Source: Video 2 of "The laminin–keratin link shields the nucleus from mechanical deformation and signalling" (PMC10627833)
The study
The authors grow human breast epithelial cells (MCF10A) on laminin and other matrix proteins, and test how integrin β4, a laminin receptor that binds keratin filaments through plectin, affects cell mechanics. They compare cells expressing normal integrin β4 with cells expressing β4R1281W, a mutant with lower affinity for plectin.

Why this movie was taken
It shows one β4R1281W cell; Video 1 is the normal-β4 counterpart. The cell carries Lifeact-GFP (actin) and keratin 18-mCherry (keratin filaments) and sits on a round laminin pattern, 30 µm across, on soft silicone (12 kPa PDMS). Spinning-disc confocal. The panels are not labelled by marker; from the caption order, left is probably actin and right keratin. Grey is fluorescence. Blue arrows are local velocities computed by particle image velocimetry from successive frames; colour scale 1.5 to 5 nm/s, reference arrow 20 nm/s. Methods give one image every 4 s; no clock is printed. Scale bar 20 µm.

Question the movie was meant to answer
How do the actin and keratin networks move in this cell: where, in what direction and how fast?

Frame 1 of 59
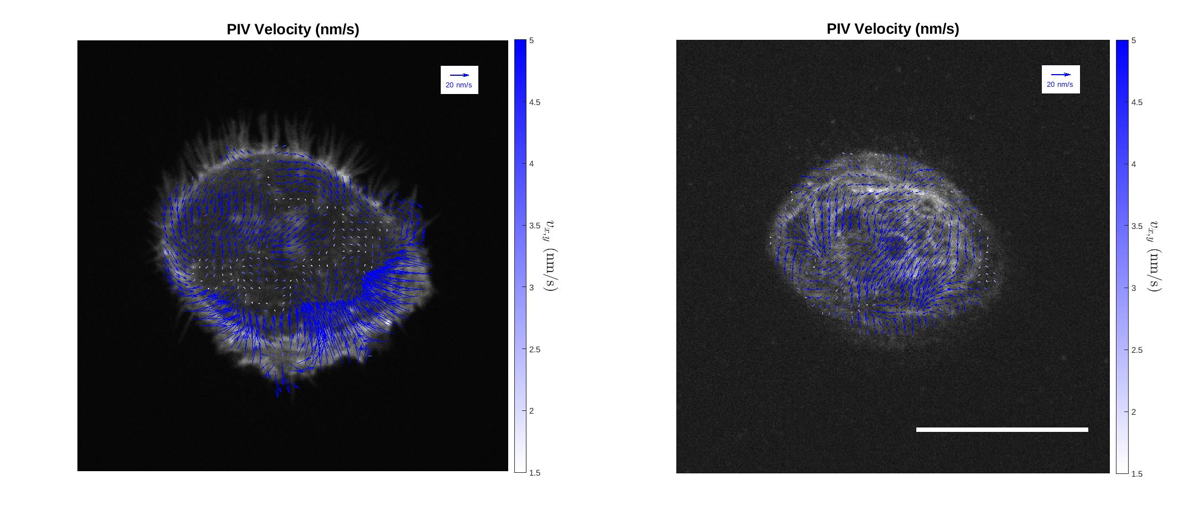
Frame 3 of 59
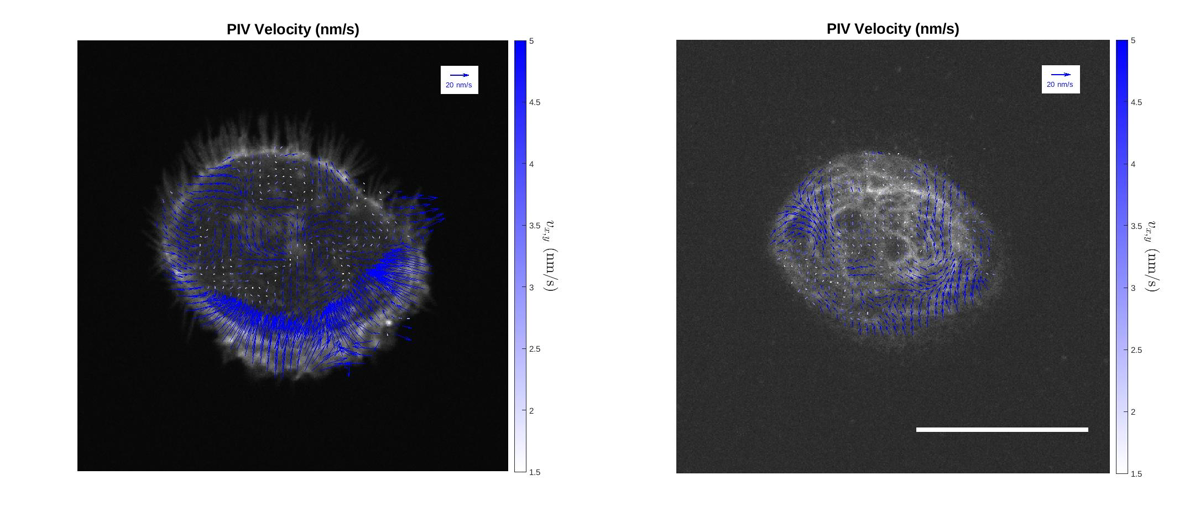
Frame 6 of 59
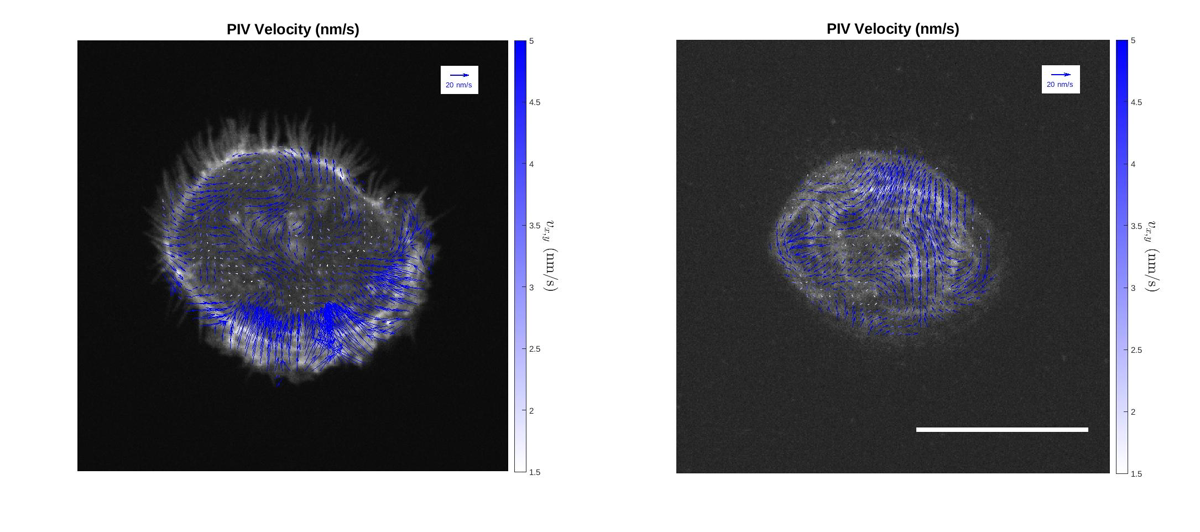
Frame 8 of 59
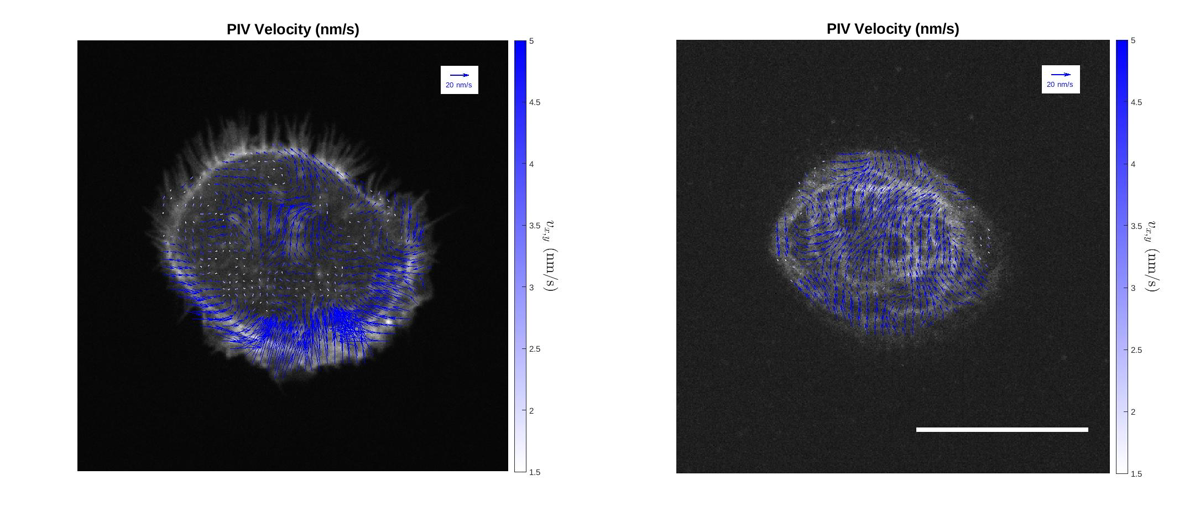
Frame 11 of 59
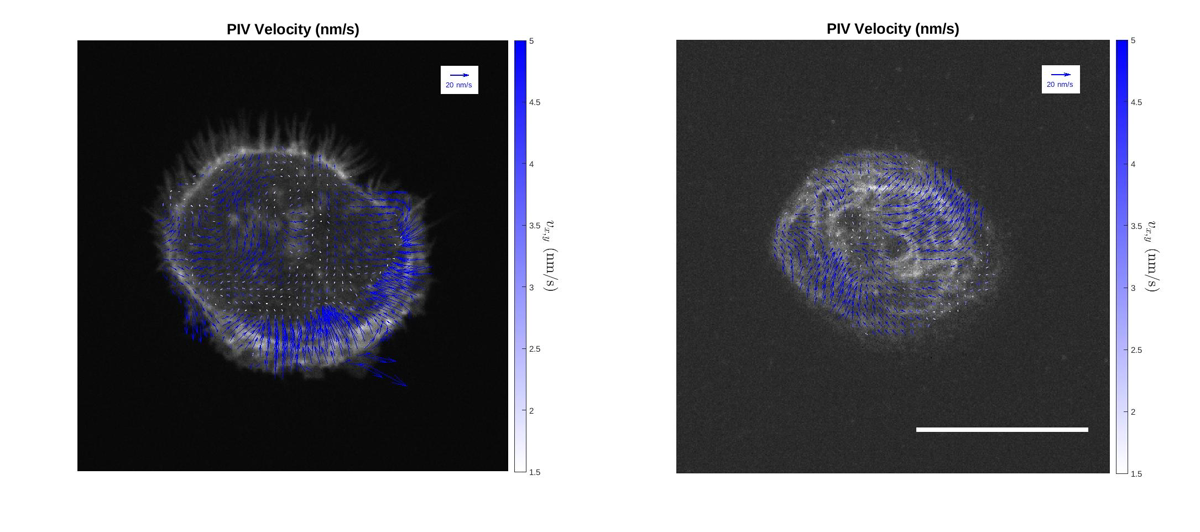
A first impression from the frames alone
Keratin cage creeps as a body toward the lamella, against the actin inflow there. Keratin vectors change direction almost every interval, yet the arcs and round gaps keep their arrangement while the mesh centre ends about 0.5 µm nearer the lamella and shoulder flank (2–4 nm/s, measured earlier against fixed specks). Actin in the lamella flows the opposite way and the cell outline barely moves, so drag by lamella actin is not a sufficient cause. Candidates are nuclear displacement, pull by microtubule motors, pull from the spiked margin's cortex, or cytoplasmic flow acting on a poorly anchored cage. Averaging one-step PIV vectors could miss this slow component altogether.

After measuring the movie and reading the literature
Keratin cage shifts slowly toward actin-rich cell edge
In one mutant breast cell the keratin network shifted by roughly 0.4 micrometres in four minutes toward the side where actin flows inward, moving further than the actin seen over the cell centre, while one far edge of the cell pulled in; what drives it is untested.

Not testable here: the driver (no nuclear or microtubule marker, no drugs) and any effect of the mutation (one cell per genotype). What follows concerns 1 of 1 mutant cell.

The creep is real. With the overlaid arrows masked, keratin in 134 of 138 usable blocks fits a shift of 2.3 px down and 2.9 px right between the first and last eight frames, about 0.42 µm at 2.1 nm/s. Bright fixed specks moved at most 0.35 px, and a synthetic shift was recovered. It is not a pure rigid glide: the cage first moves up for about 45 s, swirls slightly late, and one sector of its edge, at 20°, moves inward.

Lamella actin moves inward at about 6.5 nm/s, so lamella drag has the wrong sign at the bottom and right. But the outline is not still: the left actin rim retracts about 1 µm in step with the keratin edge beside it, and actin on that flank moves the way the cage does. Actin as a whole is therefore not excluded as the driver.

I first preferred a shift of the whole cell body. A paired test weakened this: keratin moved further than inner actin texture in 49 of 53 blocks at fine scale and 54 of 63 at coarse scale, 4.1 against 1.2 px along the creep. Against that, only 53-63 of 100 blocks were trackable, the actin may lie at another height, and left actin blocks moved slightly more than keratin in the second half. I now favour, at 45%, a loosely held cage displaced from the retracting far margin and sliding relative to cortical actin; this cause is inferred.

The normal cell's keratin shifts 0.18-0.20 µm toward its lamella in file order, with no specks to exclude drift. That video probably runs backward: actin streams outward at 12.8 nm/s, yet 82% of 542 isolated arrows and Fig. 4i point inward. Some arrow tests were ambiguous. So it neither repeats nor cleanly lacks the creep.

The paper plots azimuthally averaged radial velocity and absolute speed, not net translation, which nearly cancels in the former. One-step averaging itself retains it in my measurements. Nearest known, keratin moves forward at the rear of migrating keratinocytes, measured in the cell's own frame. What is left as new is one cell's net cage shift on a laminin island, exceeding the imaged actin. Interest is modest, with a caution about Video 1's frame order.

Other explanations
1. Keratin-specific transport (microtubule motors) or pull by the spiked cortex: 20%. For: keratin moves relative to actin texture. Against: rim retraction happens at the same time; no test of motors.
2. Shift of all layers of the cell body: 15%. For: inner actin moves 1.2 px in the same direction over the full interval; in the later half the left actin blocks moved 2.0-2.2 px against keratin 1.6. Against: the paired counts above.
3. Nuclear/endoplasm rotation: 10%. For: late swirl, keratin 1.2±0.4° and inner actin 1.8±0.9° the same way. Against: translation is present when rotation is not.
4. Flattening or spreading of the cage: 7%. For: edge advances at bottom and right, lower rim sharpens. Against: left edge moves in; focus index flat.
5. Drift, jitter, arrow residue: 3%. Against: specks; residue would hold motion down, not create it.
Lamella actin drag alone has the wrong sign at the bottom and right. Drag by left-flank actin is not excluded, so actin as a whole is not ruled out.

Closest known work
Nearest, PMC7067805 (opened): migrating keratinocytes; keratin flow rearward in front and centre, forward at the back, local actin and keratin directions similar, measured in the frame of the moving cell. Same: keratin at the far side moves toward the front. New here: a net shift in the fixed frame, in a cell held on a laminin island, with keratin moving further than imaged actin.
PMC6432717 (opened): on islands, nucleus and keratin network follow actin swirling in latrunculin-treated keratinocytes. Same: keratin moves as a unit on an island. Differs: drug, rotation, with actin.
PMC4805305 (opened): keratin faster in plectin-depleted cells and in controls lacking hemidesmosome-like structures. Same: loose anchorage, more movement. Differs: no cage translation in the passages read.
PMC7924876 (opening of abstract only): keratin retracts toward the nucleus when actin/tubulin are inhibited.

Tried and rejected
Drift and focus: rejected.
Whole-body shift, my earlier preferred reading: weakened by a check.
'Averaging one-step vectors misses the creep': not supported for my own shifts; they sum to 3.4 down, 3.2 right px, near the long-lag value. I did not average the authors' arrows. Azimuthal radial averaging is what nearly cancels it. Whole-cage one-step shifts average 5.0 nm/s (3.0 in the normal cell), mostly back-and-forth, so absolute speeds may include jitter.
Normal-β4 video order. For reversal: lamella pixels +12.8 nm/s outward in file order, 6% inward of 923; 82% of 542 isolated arrows point inward; keratin arrows fit reversed k to k+1 motion best, -0.20/-0.18 against +0.10/+0.15; Fig. 4i shows inward actin at the upper left. Against or uninformative: actin arrows ambiguous, -0.11/-0.10 against +0.11/+0.09; crude decode only 56% inward; noise/bleaching flat. Mutant video has the forward sign, +0.21/+0.12, though isolated arrows there are few (63% of 79 inward).
Wide-mask analysis replaced; a check printed nothing, rerun as 16; spike tracking inconsistent, dropped.

